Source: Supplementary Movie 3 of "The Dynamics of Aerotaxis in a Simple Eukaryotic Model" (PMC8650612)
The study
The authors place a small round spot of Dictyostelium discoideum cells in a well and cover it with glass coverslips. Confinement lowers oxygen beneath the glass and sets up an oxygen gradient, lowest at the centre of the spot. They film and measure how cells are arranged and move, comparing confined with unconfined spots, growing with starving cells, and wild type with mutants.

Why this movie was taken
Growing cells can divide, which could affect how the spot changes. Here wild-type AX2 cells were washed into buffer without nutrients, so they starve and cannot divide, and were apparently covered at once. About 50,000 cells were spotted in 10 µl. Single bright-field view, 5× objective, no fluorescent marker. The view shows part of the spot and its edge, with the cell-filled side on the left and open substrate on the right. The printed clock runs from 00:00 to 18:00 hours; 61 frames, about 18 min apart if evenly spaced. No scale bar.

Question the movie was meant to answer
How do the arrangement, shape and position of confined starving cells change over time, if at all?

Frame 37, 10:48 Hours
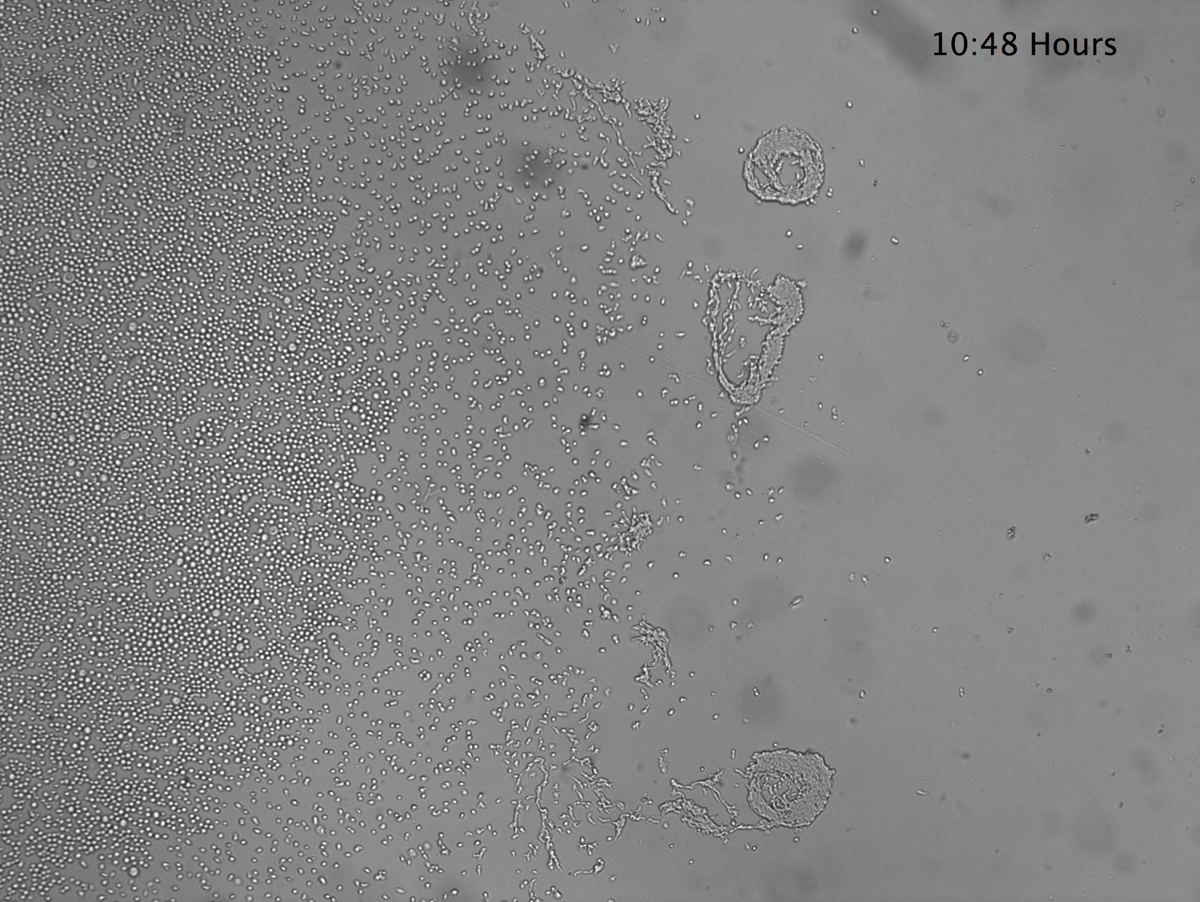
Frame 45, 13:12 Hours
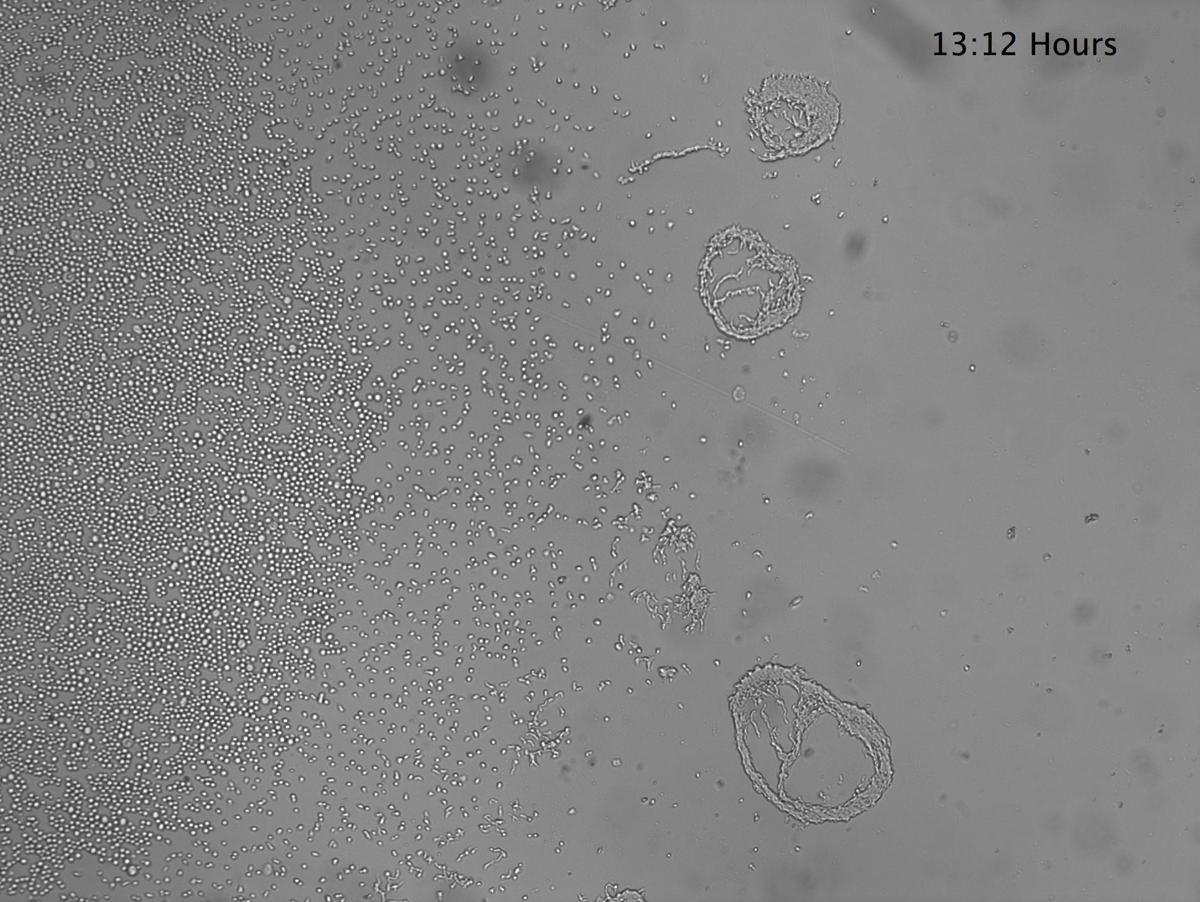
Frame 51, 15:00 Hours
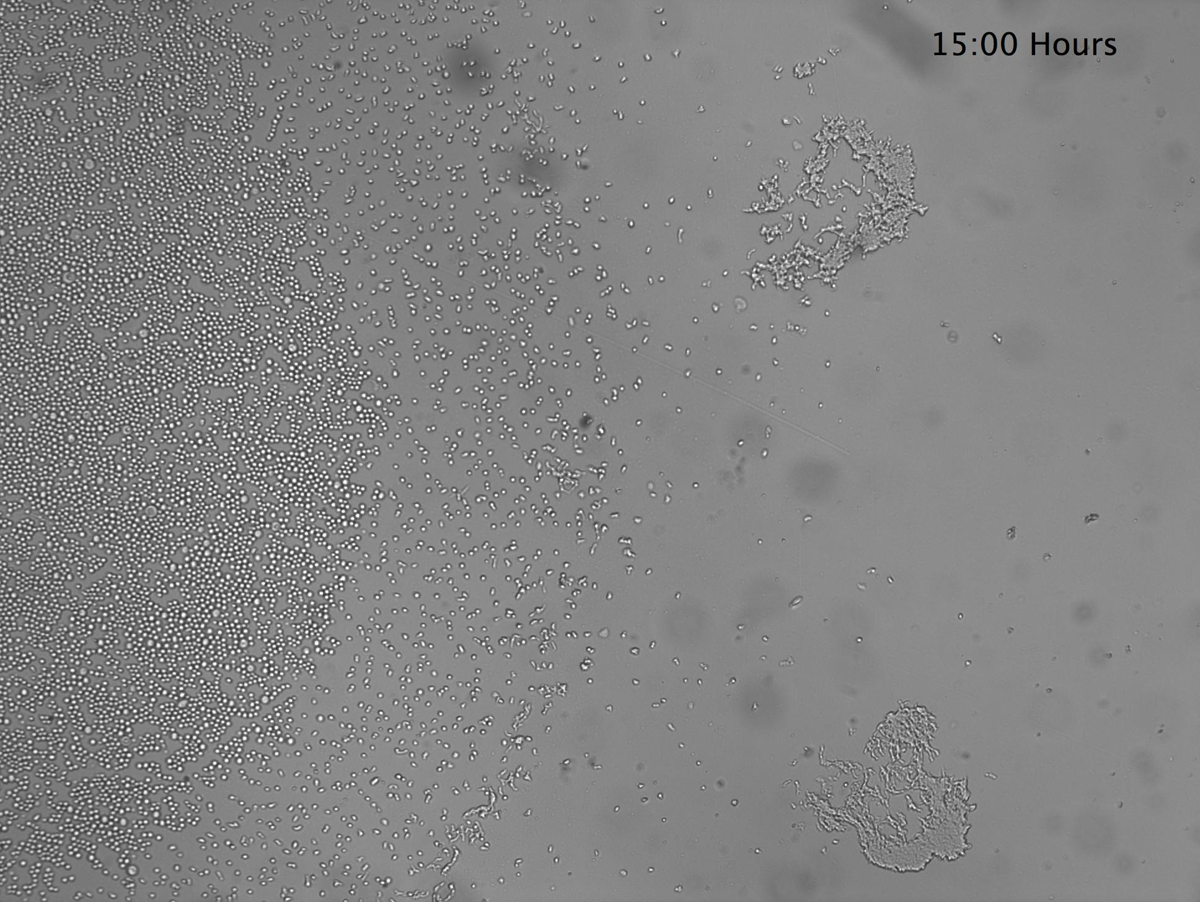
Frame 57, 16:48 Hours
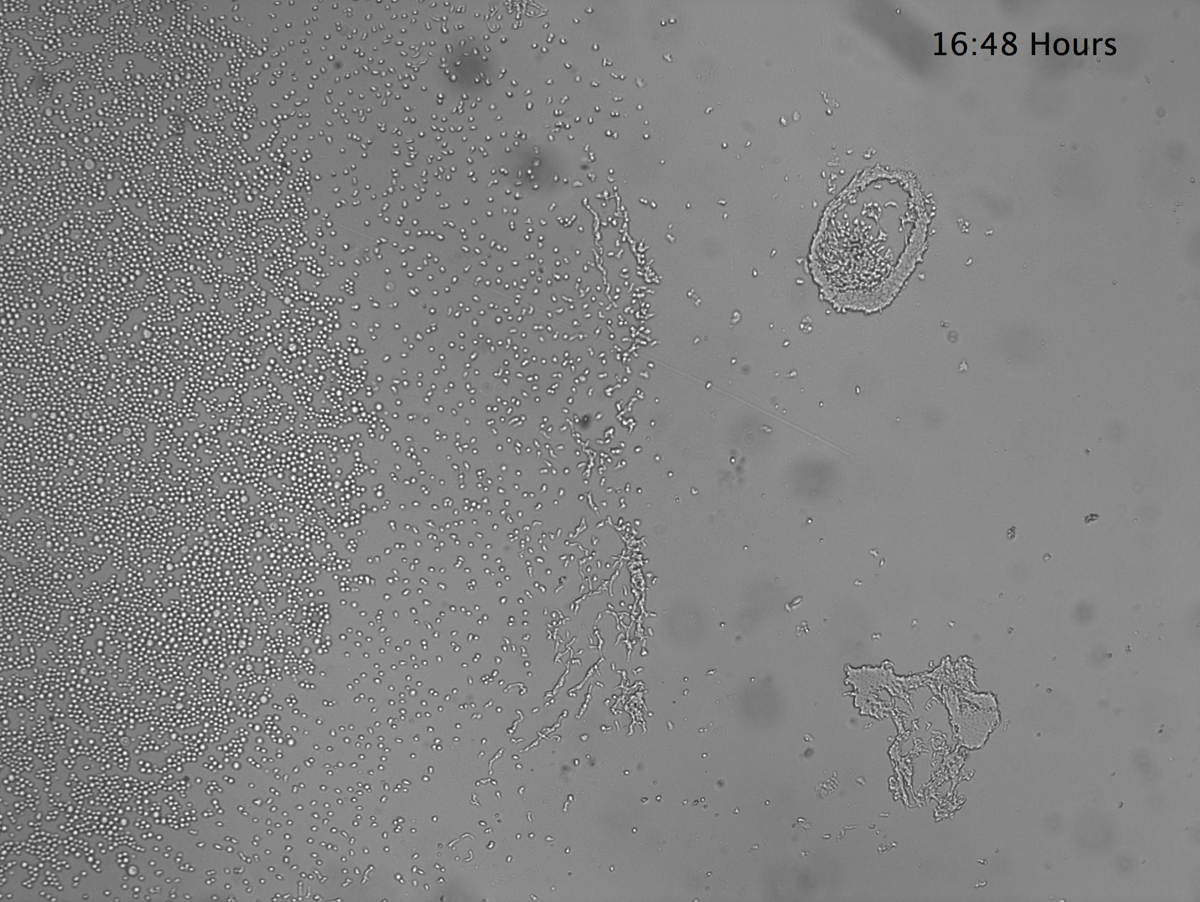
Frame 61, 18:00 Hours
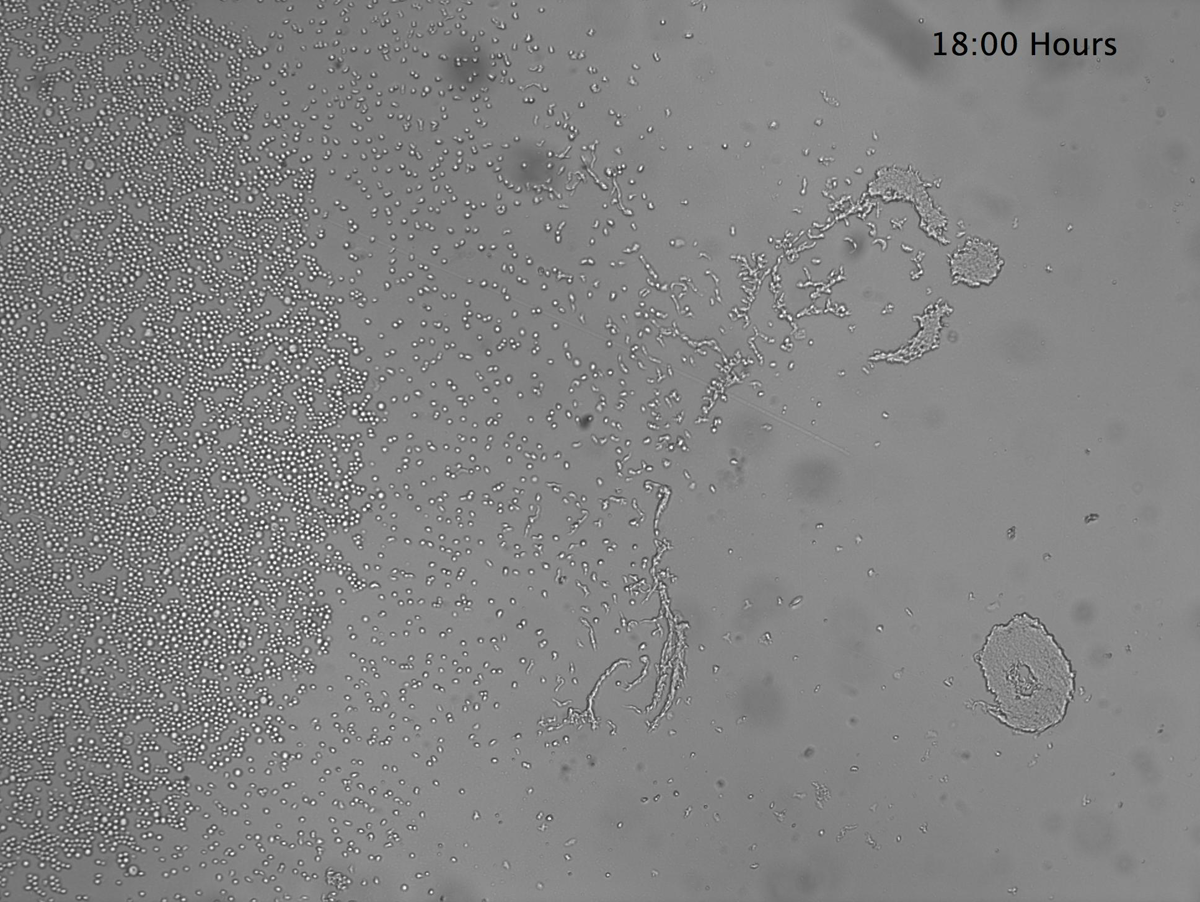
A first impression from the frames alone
The sparse zone's edge may organise in repeated episodes, not just one late second front. Seen: around 10:48-11:06 cells at this edge already gather into strands roughly parallel to the rim, in an upper stretch and a lower-middle stretch. These break up or are lost by about 11:42-13:12. A fuller front forms at 15:18-16:48. The first band compacts at about 06:18, so front-like gathering occurs near 6, 11 and 16 h. Inference: a leftover population may repeatedly refill, self-organise and shed its leading cells, either by rebuilding a gradient or by periodic cAMP competence. The notes treat the 11 h strands as small abortive clusters. Only two or three episodes are visible, so periodicity is a suggestion.

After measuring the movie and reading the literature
Starving cell spot rebuilds its front once
In one film, after the first dense rim of starving amoebae broke into clumps, the cells left behind built one clear second rim at about 16 hours; a patchier gathering at about 10 to 11 hours follows the first clumping without a pause, so a repeating rhythm is not shown.

Tests the claim needs and lacks: replicate long movies, oxygen or cAMP readout, signalling mutants and cell tracks. None can be run here. The three other movies last 3-5 h. Everything below concerns one spot.

The claim is that leftover starving cells organise at the sparse zone's edge near 6, 11 and 16 h. I find two clear fronts, and a middle gathering that is real but not a separate front.

The movie is technically sound. The first front compacts by about 6 h and breaks from 6.9 h. From 7 to 11 h its pieces stay joined to the zone by streams, and by 10 h cells and an attached aggregate line much of the rim. The 11 h strands follow this recruitment without a quiet gap. The upper strand leaves the view by 11:42; the lower one compacts and probably merges with the bottom aggregate before 13:48.

The authors define a corona by a local density maximum. My edge-to-interior ratio is 2.11 at 5.4 h, 1.14 at 10.8 h, 1.04 at 11.1 h, 0.72 at 13.2 h and 1.62 (1.26-2.05) at 16.2 h, stable over three thresholds. Counting sectors is kinder to the reader: 13 of 14 had some edge peak at 10.8 h, against 3 of 14 at 13.2 h and 14 of 14 at 16.8 h. But 10 of 14 already had one at 9.0 h, so 11 h has no clear start, and the sectors do not share one radius. At 11:06 cluster extent equals the largest random value; at 16:12 it is 0.74 against at most 0.34.

During the late front 11 of 14 sectors advanced outward, and the outer band gained about as much covered area as the inner band lost. This fits refilling from within, though the inner band was already falling, so the change may be that cells stay at the edge instead of joining aggregates. What triggers it, oxygen, cAMP or both, is untested.

The paper describes the first front and its fragmentation, and argues that fragmentation inhibits a new corona; its figure of this experiment stops at 7 h, and the Discussion read adds no later front. The nearest paper, the same assay in buffer, and the commentary on this movie mention no second front in what I read; the former's movie was not available to me. Periodic shedding by feeding swarms is known but needs proliferation. What is left as new is one late second front in one spot.

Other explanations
1. Three true episodes about 5 h apart (about 25%). For: 13 of 14 sectors peaked at 10.8 h, 3 of 14 at 13.2 h, 14 of 14 at 16.8 h. Against: no preceding lull; sectors gather at different times (9.6 h middle, about 10.8 h lower); whole-rim contrast only 0.98-1.14 at 10.8 h; cluster extent equals the largest null at 11:06; an aggregate touching the rim contributes until 10:30.
2. Chance clumping explains the 11 h strands (about 10%). For: null overlap at 11:06. Against: strands persist 3-4 frames and are coherent.
3. Trigger of the late front: (a) rebuilt oxygen gradient as the rim empties or aggregates move off, (b) late cAMP competence of leftover cells, (c) both. Aligned chains fit cAMP streaming; a rim-wide, advancing front fits an oxygen cue. Cannot tell.
4. Imaging artefact: not supported by drift, brightness or frame-difference checks.

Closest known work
Nearest: PMC8378850 (opened, passages): same spot assay in phosphate buffer; ring to about 4 h, disintegrates, aggregates from about 10 h (its Video 6, which I could not see). Same: ring, break-up, aggregation. Left as new: a second rim-wide front among the remaining cells, unless that video shows one.
PMC8924511 (opened): commentary on this very movie; ring reaches the edge at about 6 h, stops, cells aggregate. No later front mentioned.
PMC12130873 (opened, passages): feeding swarms shed clumps every 4.35-4.6 h. Similar repeated shedding; differs because proliferation drives it and clumps are left at the rear.
PMC4184345 (not opened, abstract only): up to 15% of starved cells do not aggregate; relevant to leftovers, not fronts.
PMC10307954 (not opened, abstract only): aerotaxis below 2% oxygen; no repeated fronts in the abstract.

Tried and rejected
First kymographs were saturated and not used. The rim-fraction series in a check is unreliable before about 10.5 h because aggregates touching the rim were removed with it (false zero at 9:18); frames 37-61 were redone with a fixed zone, four settings and a random null. Sector counts, three thresholds and a second inner band were added; the sector counts weakened my claim that the middle gathering is merely patchy, and I lowered my confidence. The random null uses the observed radial profile, which already contains the clusters, so it is conservative. Periodicity analysis rejected: at most three events in one spot. No conversion to micrometres.

